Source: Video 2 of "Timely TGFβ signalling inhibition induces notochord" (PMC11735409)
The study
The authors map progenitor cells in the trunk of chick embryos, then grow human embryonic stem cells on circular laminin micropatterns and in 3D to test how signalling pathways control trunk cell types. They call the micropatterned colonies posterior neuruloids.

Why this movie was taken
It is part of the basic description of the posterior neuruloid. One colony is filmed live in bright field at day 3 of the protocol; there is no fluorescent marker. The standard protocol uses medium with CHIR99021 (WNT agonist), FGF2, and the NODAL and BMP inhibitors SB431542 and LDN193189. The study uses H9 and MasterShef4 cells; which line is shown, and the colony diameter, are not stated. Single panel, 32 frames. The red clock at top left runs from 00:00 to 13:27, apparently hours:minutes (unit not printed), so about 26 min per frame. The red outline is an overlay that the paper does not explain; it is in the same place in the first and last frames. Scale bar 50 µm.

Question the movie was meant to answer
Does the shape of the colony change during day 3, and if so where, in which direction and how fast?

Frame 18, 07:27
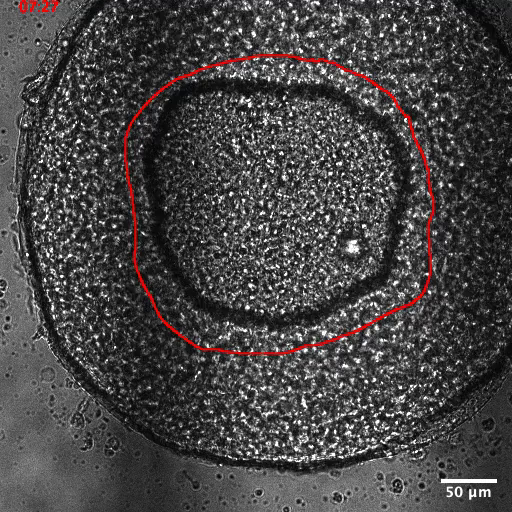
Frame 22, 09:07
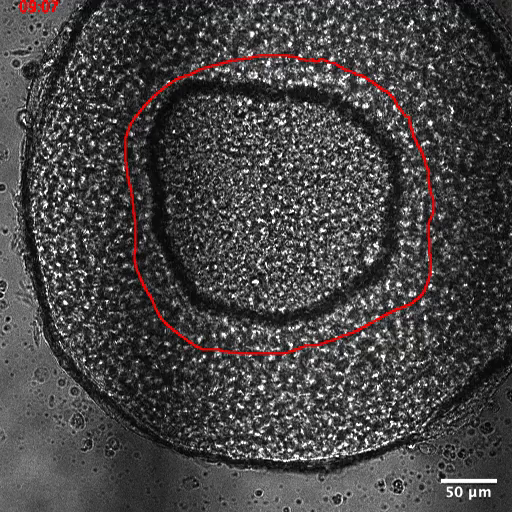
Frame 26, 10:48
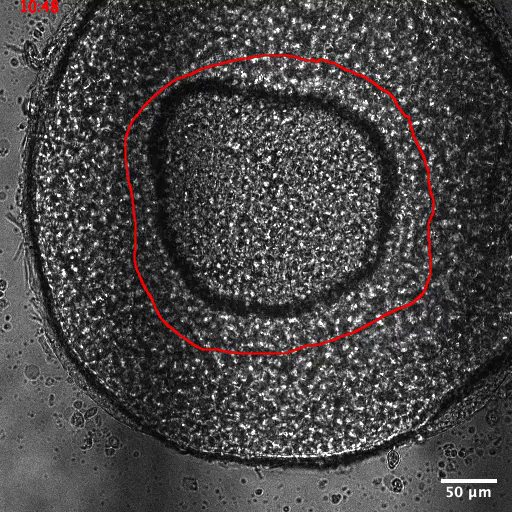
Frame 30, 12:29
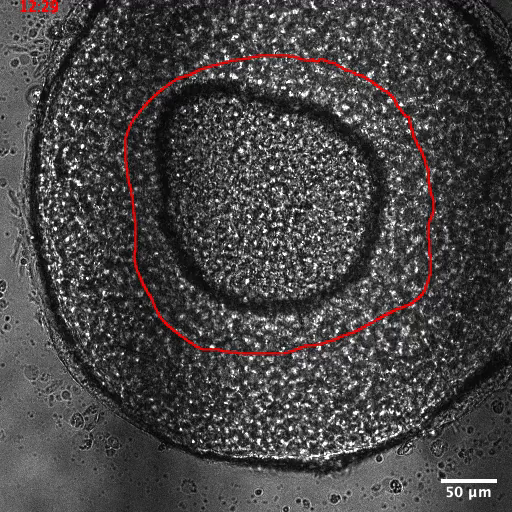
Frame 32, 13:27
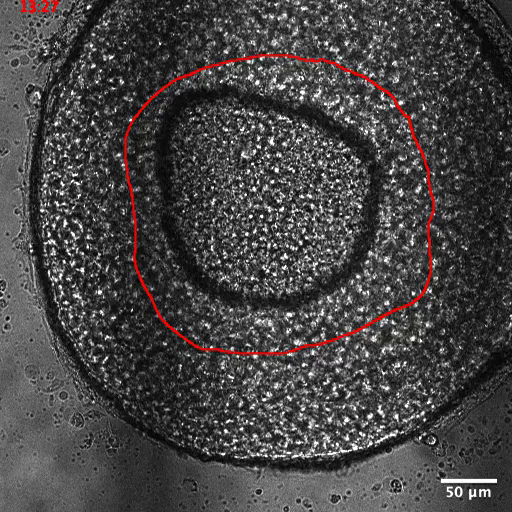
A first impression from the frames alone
The closing boundary keeps one corner and makes a new one. Seen: the corner at the far end of the top edge stays pointed while its neighbours advance. In frames 31-32 the smooth shoulder on the other side becomes an angle between two straighter segments. Known: even line tension, as in a simple purse-string, rounds corners. Inference: the boundary may be made of segments that advance separately (fold panels or tissue blocks) and meet at hinges or anchored points. The second corner appears late and lasts only two frames here.

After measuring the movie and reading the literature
Closing ring of stem cells keeps its corners
In the one live colony filmed, a ring of human stem cells folds inward over 13 hours and its opening shrinks without becoming round: the upper-left corner stays sharp, and the upper-right one, which looked new at the end, had been bent for hours.

A posterior neuruloid is a disc of human stem cells whose margin thickens and folds inward, leaving a central opening. The first reader saw one corner kept and another made, and suggested segments joined at hinges. The hinge idea needs tissue height, myosin or adhesion data and a second live colony; none exists here, so the cause stays untested.

I traced the rim in 32 frames of this one colony. The area roughly halves, yet circularity stays at 0.95-0.97. The top-left corner is real: it bends more than a noisy circle or ellipse in 15 of 15 frames from 18 to 32, on both sides of the dark band. It is not perfectly constant: the bend moved about 20° around frames 9-12 and blunts slightly after frame 28. Rim beside it advances about 0.5 µm/h, while the lower-right side advances 4.4 µm/h. Debris looks nearly still, although part of the colony lies outside the frame.

The upper-right corner is not new at the scale of a tenth of the perimeter: it exceeds the noise limit in 23 of 23 frames from 8 to 30 and averages 64-66° from frame 11 to the end. The upper edge beside it straightens steadily. One result goes against me: on the inner flank, the jump at frame 31 is larger than all 26 earlier steps. Since the centre and outer flank show no unusual step, I read it as a late local tightening of the lip, or focus, resting on two frames. The strongest early corner, lower right, weakens without vanishing.

Even tension alone would have given nearly a circle, which did not happen. Plain shrinkage of the frame 18 shape reproduces the final corner angles, so hinges are not required. But shrinkage from frame 5 does not, and contour distances separate the models poorly. I infer sectors of a thick ring advancing unequally, consistent with the authors' view that cells behind the lip drive movement.

In fixed Video 1, one colony, both ends of the opening are sharper than a matched ellipse in 14 of 14 planes, narrowly in the top ones. So angular openings can be real in depth there. Figure 3b and Extended Data Fig. 3 picture angular openings; Extended Data Fig. 4 adds nothing on shape. The passages I read describe only inward closure.

That gap shape reflects closure mode is known from flat epithelia and the mouse neuropore. What remains new is one live example in a human trunk model.

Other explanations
(a) Hinged panels or anchors at corners (first reader), about 0.2. FOR: the top-left sector is nearly fixed and sharpens to frame 28; late inner-flank tightening at upper right. AGAINST: shrinkage without hinges reproduces the corner angles from frame 18, the lower-right corner weakens and the top-left bend moved about 20° early. Not testable without tissue data.
(b) Even rim tension as sole driver, below 0.05. Against: circularity does not rise; TL, UR and LR exceed a noisy circle in 15 of 15 late frames, LL in only 9 of 15. Rim tension as one of several forces is not excluded.
(c) Uniform normal advance, which keeps corners, about 0.1 as sole cause. FOR: TL 79° predicted. AGAINST: UR 72° predicted versus 60°, and sectors advance unequally.
(d) Focal plane or lip shape: about 0.05 for the top-left corner (both flanks show it), about 0.35 for the frame 31-32 tightening, which is unusual only on the inner flank; the band widens from 12 to 14 µm.
(e) Stage drift or whole-colony slide: about 0.05. Debris nearly fixed, but outer rim above and at right is out of frame, so a colony-level shift cannot be fully removed.

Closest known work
Nearest: PMC4510701 (opened by passages), gap closure in flat epithelia. Same: purse-string makes gaps rounder; when crawling dominates, edges advance faster than corners and the gap sharpens. Differs: flat monolayer gaps, not a folding 3D ring.
PMC8126771 (opened by passages): mouse hindbrain neuropore closes asymmetrically while staying elongated, modelled by purse-string plus crawling with asymmetric geometry. Differs: embryo, two zippering ends.
PMC7927627 (opened by passages): human micropatterned neuroepithelium folds from periphery to centre; circularity 0.94, hinge cells in cross-section. Differs: no plan-view corner dynamics in the passages read.
PMC10369253, PMC9033270, PMC7008250: seen in search only.
Left as new: one live example of corner retention and unequal advance in a closing human posterior neuruloid.

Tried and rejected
Narrow-window curvature peaks were too noisy to date corners. Phase correlation of debris gave inconsistent drift where the colony edge intrudes. TBXT as predictor of corner position: inconclusive. Contour distance as a test between closure models: barely discriminates. An ellipse as explanation of Video 1's corners: rejected in 14 of 14 planes, marginally at the upper-left end in the top planes. A first noise-test script returned nothing and was rerun. Searches found no direct precedent for corners in neuruloids.

